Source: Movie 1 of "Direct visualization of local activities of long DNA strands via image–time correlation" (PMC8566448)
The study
The authors film purified, fluorescently labelled bacteriophage T4 DNA (166 kbp, contour length 57 µm) in propanol–water containing an antagonistic salt with a hydrophobic cation (PPh4Cl). They test whether correlating pixel intensities over time can quantify the behaviour of long DNA molecules.

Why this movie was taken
It is the single-strand example at low salt (1 mM PPh4Cl), cropped from the bottom-left of a larger recording (Data No. 4). There are no cells. DNA carries the dye YOYO-1 and is viewed by fluorescence video microscopy (100x oil objective, about 25 °C). The camera was black and white; colour was added afterwards, with green for high fluorescence intensity and blue for the non-fluorescent background. Dye bleaching is possible. Single panel, 250 x 250 pixels, no clock or scale bar. The paper gives a camera rate of 30 frames per second; the file contains many repeated frames, so its real duration is uncertain.

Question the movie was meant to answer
How do the shape, length and position of a single long DNA strand behave over time in low salt?

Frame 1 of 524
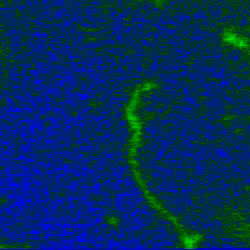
The system is a single purified phage T4 DNA molecule, a 57 µm polyelectrolyte with no cell or protein acting on it. Its backbone phosphates repel one another, and thermal collisions with solvent constantly bend it. DNA is stiff only over roughly 50 nm, so a free T4 molecule in ordinary aqueous buffer relaxes into a loose coil a few micrometres across. Here the solvent is propanol–water with 1 mM PPh4Cl, whose hydrophobic cation favours propanol while chloride favours water. That cation could screen the phosphates or associate with the DNA. The experiment asks how shape, length and position fluctuate under these conditions.

The strand starts elongated rather than coiled or condensed: YOYO-1 traces a continuous, gently curved path with a hooked end. Something probably holds or stretches it, such as surface attachment, flow or confinement. YOYO-1 signal is concentrated in a compact knob at the opposite end, which may be a coiled segment, an attachment point or overlapping DNA. The strand is thin near this knob and broader and brighter toward the hook, suggesting more slack DNA there, as in a polymer tethered at one end, though defocus could contribute. A shorter, compact labelled object nearby is probably another DNA molecule. One frame cannot establish tethering or motion.

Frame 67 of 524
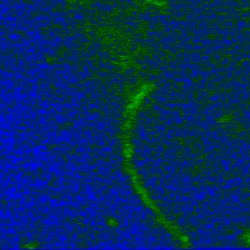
The DNA strand now behaves like a slack chain held at two points, with its middle free to bend. Its hooked end and its knobbed end both stay nearly in place, while the span between them shifts from a gentle curve to a sharper mid-strand bend, then a broad bow near the hook, and finally a smoother arc. This corrects my one-end tether suggestion: the hooked end is probably stuck too, most likely to the glass, although the strand may continue past the knob at the crop edge.

Thermal bending probably drives the changing shape, but the bow keeps to one side. Diffuse YOYO-1 signal, probably out-of-focus DNA, drifts toward that same side, so weak solvent flow may add drag. Neighbouring labelled DNA also changes shape and position, as expected for unattached molecules. The knob looks smaller now, perhaps because coiled DNA there has loosened, though defocus or bleaching could contribute. The strand shows no collapse.

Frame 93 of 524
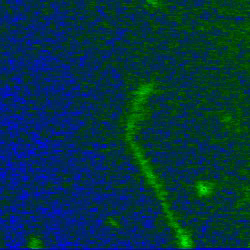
The strand pulls back much of its bow while its remaining slack moves along it, with both ends still held. The bow sharpens near the hook, that part then straightens as the bend shifts toward the knob, and finally the knob-side half pulls nearly straight, leaving a shallow bend nearer the hook. The bow falls from about a quarter of the hook-to-knob distance to about a sixth, and the visible path shortens by roughly a tenth from its longest, so some contour must be hidden in unresolved or out-of-plane bends. Thermal motion probably drives this.

The case for weak flow is stronger now: several unattached, probably DNA, objects drift toward the bow's outer side and from the knob end toward the hook end, while a few small spots stay put, presumably stuck to glass. Drag would explain why the strand keeps bowing that way. One diffuse object appears to reach the strand, coincide with a brief bright patch on it, then reappear faintly beyond. This is probably a molecule passing at another depth, not local condensation.

The knob's YOYO-1 signal recovers, dims and recovers again, so its earlier shrinkage was not simply bleaching or permanent loosening; changes in focus or reversible coiling fit better.

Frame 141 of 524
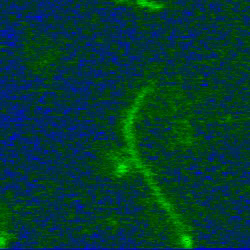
The strand remains pinned at both ends while its middle bows further out. The hook-side half straightens, then a sharper mid-strand bend forms, broadens into the deepest bow of this interval, and eases slightly. With the ends fixed, a deeper bow needs more visible contour, so the DNA is probably drawing on slack stored in unresolved bends, the knob or out-of-plane segments. Its consistent side still fits weak drag plus thermal bending.

A free molecule, probably DNA, shows the contrast. It first appears elongated, then a compact object, probably the same molecule, approaches the strand's inner side. The strand next brightens and thickens mid-span, with a small spot beyond it, and finally a bright object with a hazy tail sits against its outer side. The free molecule has probably crossed, most likely at another depth. Brief contact or entanglement remains possible because the two signals now touch, but the strand shows no obvious local kink or condensation.

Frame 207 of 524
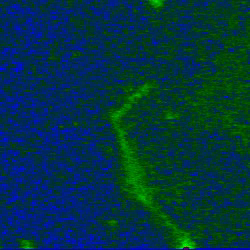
The strand stays pinned at both ends while its slack slides along it: the bow deepens to its greatest reach near frame 195, then eases again. The bend first sharpens near the hook, splits into two corners and rounds into a smooth arc. It then swings out to about a third of the hook-to-knob distance, lengthening the visible path by about a tenth, before drawing back to about a quarter and ending in a single sharp corner with a nearly straight hook-side arm. Such a corner needs no break or condensation, since DNA bends over about 50 nm, well below optical resolution. Thermal motion plus drag probably suffices, though brief sticking to the glass at the corner is possible.

The free molecule touching the strand earlier separates and drifts steadily away to the outer side, without visibly pulling the strand along. This argues against lasting entanglement and supports both passage and flow.

More free molecules, probably DNA, then approach from the inner side. One becomes a haze beside the strand just before the knob-side half thickens, so the thickening is probably an overlapping, out-of-focus molecule, although locally gathered slack could look similar. The knob's YOYO-1 signal again dims and recovers.

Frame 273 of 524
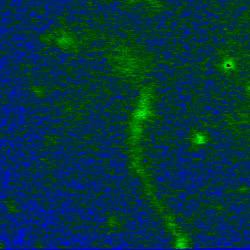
The strand gives back slack that it had paid out: pinned at both ends, it relaxes from its cornered bow to a shallower curve. The corner rounds off at once, so lasting adhesion to the glass there is unlikely. The bow later flattens, deepens again into a smooth arc, and finally shallows as the hook-side half straightens. With the ends fixed, this visible path, about a tenth shorter, means some contour is again hidden in unresolved bends or out of plane. The strand fluctuates reversibly, without progressive stretching or collapse.

Free molecules, probably DNA, keep drifting toward the outer side, alternating between compact and diffuse, so either their coils or their depths are changing. The thick patch on the knob-side half slides to the strand's outer edge and leaves as a separate molecule, so it was a passing molecule rather than gathered slack. Two diffuse molecules in turn cross the hooked end, which blurs and reappears in place, so its anchor holds. A bright patch near the hook appears as the second moves off; it could be gathered slack or another overlapping molecule. Another haze reaches the knob from the inner side as the knob swells, and a diffuse object later lies beyond it, so passing DNA probably explains that swelling; the knob then shrinks and becomes compact again, which bleaching cannot explain.

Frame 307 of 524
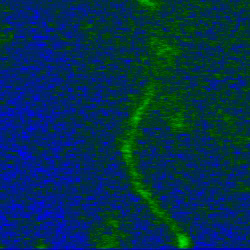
The strand keeps trading slack between its two pinned ends, deepening and releasing its bow without net lengthening or collapse. The shallow curve becomes a smooth arc, then a sharp corner close to the hook with a nearly straight span toward the knob. It opens back to a shallow curve, and finally the bend moves toward mid-strand and forms a slender, deeper arc. Thermal bending plus weak drag still suffices.

The earlier bright patch near the hook vanishes quickly, so it was not lasting condensation. A compact free molecule, probably DNA, drifts up to the strand's inner side beside the corner. A similar patch then appears near the hook, persists briefly and is gone by the end. Overlap or short contact with that molecule is plausible, but I cannot see it emerge on the outer side, so gathered slack remains possible.

The knob spreads, dims and ends compact and bright, again arguing against bleaching as the main cause.

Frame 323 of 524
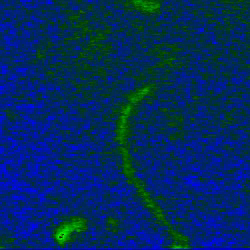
The strand shifts its slack from the knob side toward the hook, still held at both ends. The knob-side half first has a shoulder, which smooths out as the bow's deepest point moves hookward. The bend then tightens into an almost right-angled corner beside the hook, leaving a short arm at the anchor, before softening into an arc. Because the corner relaxes so soon, it was probably a transient bend rather than glass adhesion or a break. Thermal bending plus weak drag remains sufficient.

A diffuse patch near the knob drifts outward and probably becomes the compact, intensely YOYO-1-bright molecule that then elongates toward the hook end. It may be rising into focus and uncoiling, or briefly catching on the glass. Other faint objects on the inner side and beyond the hook linger or wander back, so drag is probably not uniform across position or depth.

The knob dims and spreads again, possibly by defocus, uncoiling or movement past the crop edge.

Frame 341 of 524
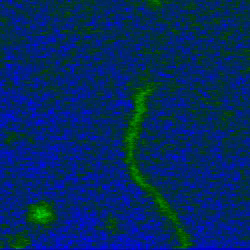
The strand takes back some of its slack and moves the rest from the hook toward the knob, with both ends still held. Its arc first rounds out and tightens near the hook. The bow then retracts, leaving a short angled arm at the hook, and finally the hook-side half straightens as the main bend settles toward the knob. The knob-side half now curves slightly the other way, giving a shallow S. Steady drag alone would favour a simple one-sided bow, so thermal bending probably adds this counter-curve.

The bright free molecule, probably DNA, shortens from an elongated shape, lingers with a hazy side, then drifts outward and becomes round and diffuse. The pause fits brief catching on the glass, but slow drift is also possible; its release rules out lasting attachment. Recoiling and defocus could both contribute to the rounding.

The knob's YOYO-1 signal recovers, then thins away, continuing its fluctuation. The strand shows no condensation.

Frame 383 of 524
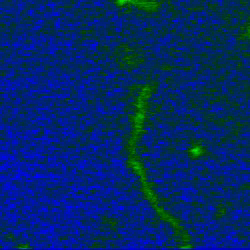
The strand passes its slack along its full length and back between the two held ends. The knob-side bend smooths and moves hookward, becoming an angled bow beside the hook. The hook-side half then straightens as the bend shifts close to the knob, before a smoother bow returns mid-strand. This back-and-forth fits thermal bending of a slack chain, with drag favouring the outer side. A brief dim gap beside the hook is continuous again by the next bend, so it was probably DNA out of focus, not a break.

The bright free molecule, probably DNA, loses its round shape, becomes two-lobed and leaves on the outer side, drifting hookward. Its change suggests a flexible coil rather than a rigid condensate. A diffuse object beyond the hook drifts the same way, supporting flow. Another past the hook lingers at the crop edge and spreads outward, perhaps tethered DNA.

The knob recovers its YOYO-1 signal, then dims again. The strand neither collapses nor lengthens steadily.

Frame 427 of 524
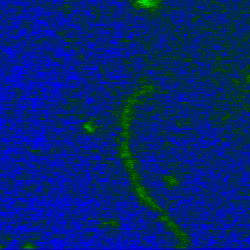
A free molecule, probably DNA, passes the pinned strand without carrying it away, the clearest crossing so far. The compact molecule first lingers on the inner side, then elongates as it approaches. The strand next looks jagged and double-lobed mid-span, then thickened on its outer side, and a compact object with a faint tail emerges beyond. The strand is then thin and smooth again, so the patch was overlap or brief contact, not condensation. A small shoulder facing the approaching molecule is probably thermal bending, though contact or disturbed flow could contribute.

After crossing, the molecule stalls while other free molecules beyond the hook have drifted outward and hookward, and a new one lingers on the inner side. Drag is therefore uneven or intermittent, or these molecules briefly catch on the glass.

The strand's slack moves hookward into a tight bend with a nearly straight knob-side span, then rounds back toward mid-strand. Both anchors hold. The knob brightens, then dims; slight bleaching could add to the strand's late dimness.

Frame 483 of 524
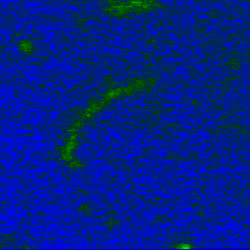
The strand loses its hold at the knob end, then catches again partway through its recoil. A tip appears just short of the crop edge at frame 435. It swings outward and toward the hook as the strand becomes shorter, broader and brighter at its free end. This is the recoil expected when thermal motion pulls a stretched polymer back toward a coil, so the second anchor had been keeping it extended. Its YOYO-1 total does not visibly fall while its visible path shrinks to about three-quarters, so most of the contour is gathered rather than lost.

A YOYO-1-bright spot stays at the old knob position. The DNA may have broken there, leaving a small piece stuck; illumination can photocleave YOYO-1-stained DNA in other work [PMC5687005]. Simple detachment from the glass or a separate stuck molecule remains possible.

The recoil stops early, within about twenty frames. By about frame 453 the tip has reached a site to the outer side, and from there to the end of the interval it stays nearly in place while the end segment curls, straightens and curls again. A free end should wander most, so it has probably re-stuck to the glass. The tip moved far outward rather than simply straight toward the hook, which fits weak outward drag during the recoil, as does a free molecule that drifts past the hook to the outer side. A small molecule on the inner side drifts the other way, toward the knob end, so flow is not uniform.

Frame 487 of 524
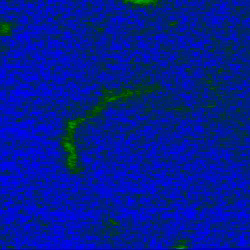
The strand keeps its shape set by two holds, the hook and the probably re-stuck tip, instead of recoiling further. Its hook end shifts only slightly, while the curled tip segment straightens and points back toward the old knob, with the tip itself staying nearly in place. The smooth arc then becomes a stepped path with a sharp corner. Thermal bending can reshape the chain this way without a break, and the thinner, dimmer stretch near the hook probably reflects defocus or local straightening.

The free molecule, probably DNA, drifts steadily outward and hookward to the crop edge, blurring and then regaining focus. The strand's last segment points against the hookward part of that drift, so drag alone does not explain its extension well. This again favours adhesion near the tip, although flow may differ with depth.

The spot left near the old knob dims but stays put, as expected for DNA stuck to glass, but this does not settle breakage versus detachment.

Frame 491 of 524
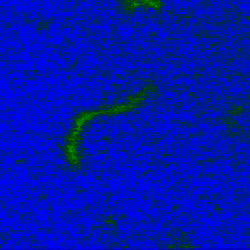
The strand continues to behave as a chain held at two points: its tip barely moves while the contour between tip and hook reshapes. The hook-side half first straightens, then sags toward the inner, knob-facing side, so the stepped path becomes a smooth S with a rounded bend leading into the tip segment. The tip keeps the site it has held since about frame 453, which strengthens the case for re-sticking. The bend softens without leaving a fixed kink, so the sharp corner was probably a thermal fluctuation.

The sag runs against the earlier outward drift, so drag does not dominate at this moment. One free molecule leaves on the outer side, but another object on the inner side sharpens, then blurs while edging slightly away from the strand. A labelled object beyond the hook spreads and becomes two-lobed, probably flexible DNA. The spot near the old knob nearly fades, then returns diffusely. It has dimmed and recovered in the same place before, and it lies at the crop edge, so small changes in focus or framing explain this better than movement of the DNA.

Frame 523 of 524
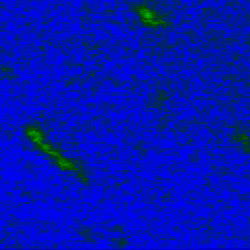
The strand now loses the hook as its anchor and recoils toward its other end, where the re-stuck tip holds. It first straightens, then at about frame 497 its hook-side end pulls free and within a few frames retracts into a YOYO-1-bright mass, while the tip barely moves. The tip's adhesion is therefore strong enough to serve as the sole anchor. Entropic recoil fits, since pulled-in contour piles up at the released end, and the strand keeps most of its YOYO-1 signal.

The bright mass then spreads outward and the strand swings into a thinner line, still shorter than before release. Such quick re-extension means a loose coil, not lasting condensation. The free end comes to point outward and hookward from the tip, the way many free molecules drifted, so weak drag on a tethered chain probably draws it out.

A faint spot remains at the old hook, perhaps a broken fragment stuck there; detachment beside another molecule is equally possible. From about frame 516 the tip, this spot, a small stuck spot and the object beyond the hook shift together, so this is probably sample drift rather than renewed detachment.

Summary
A purified T4 DNA molecule behaves as a flexible chain whose shape depends on where it is held, with thermal motion bending it and weak, uneven drag probably biasing it. The movie has no clock, so times are frame numbers. From frame 1 to 434, the strand stays pinned at its hook and knob ends, probably to glass. Slack shifts along the span, producing smooth arcs, transient corners such as the one at frame 207, a deepest bow near frame 195 and a shallow S at frame 341. The bow is on the same side of the hook-to-knob line in every one of these frames. Free molecules, probably DNA, pass the strand without carrying it away, at about frames 131–141, 203–217 and 405–415.

At frame 435 the knob end has let go and the strand recoils. By about frame 453 its new tip has stopped moving, so it had probably re-stuck. At about frame 497 the hook end also releases, and the strand retracts into a bright mass toward that tip, then partly extends again. YOYO-1 never shows lasting condensation of the strand.

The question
The movie answers this partly. While held at both ends, the strand changes shape continually but keeps a nearly steady visible length (standard deviation about 4%, extremes about 8% below and 13% above the mean) and a fixed position at its ends. Its bow varies more, from about a seventh to a third of the hook-to-knob distance. After the first release and re-sticking, its visible path is about three-quarters of the earlier mean (frames 454–483). After the second, it is a little over two-fifths and lies away from the hook (frame 521). These measure projected length, not contour: the strand keeps most of its YOYO-1 signal through both releases, so the contour is mainly gathered in, not lost. In low salt this strand therefore stays flexible and uncondensed, but its large changes in length and position follow loss of anchors. The movie cannot show free-coil behaviour or a salt effect: it has one strand, no comparison and no scale, and the strand may extend beyond the crop.

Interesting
First, both anchors fail late, and spots remain at the old attachment sites. Light may have cut the YOYO-1-stained DNA, as photocleavage is a known hazard of imaging it [PMC5687005], leaving small fragments, or the ends may have detached beside other molecules. In Movie 7 of the same study, a strand held at two points parts in mid-span and both halves recoil to their anchors, so breakage does occur in these preparations; here the failures are at or near the ends and cannot be told from detachment. I am confident of the releases but unsure of the cause. Varying the light dose, adding an oxygen scavenger and counting breaks against end releases would separate these.

Second, the released tip sticks again within about twenty frames and later becomes the only anchor. PPh4+ or propanol might promote adhesion of DNA to glass. Re-sticking is very likely, but the chemical cause is a guess. Comparing coated glass and different PPh4Cl concentrations, while tracking the tip against fixed beads, would test it.

Third, most free molecules drift outward and hookward, some stall and a few move the other way, while the doubly held strand always bows outward. Thermal bending alone should sometimes carry a slack chain to the other side, so a steady bias such as flow is likely, perhaps varying with depth; an unseen contact with the glass could add to it. Confidence is moderate. Tracer beads followed in three dimensions in a sealed chamber would distinguish these.

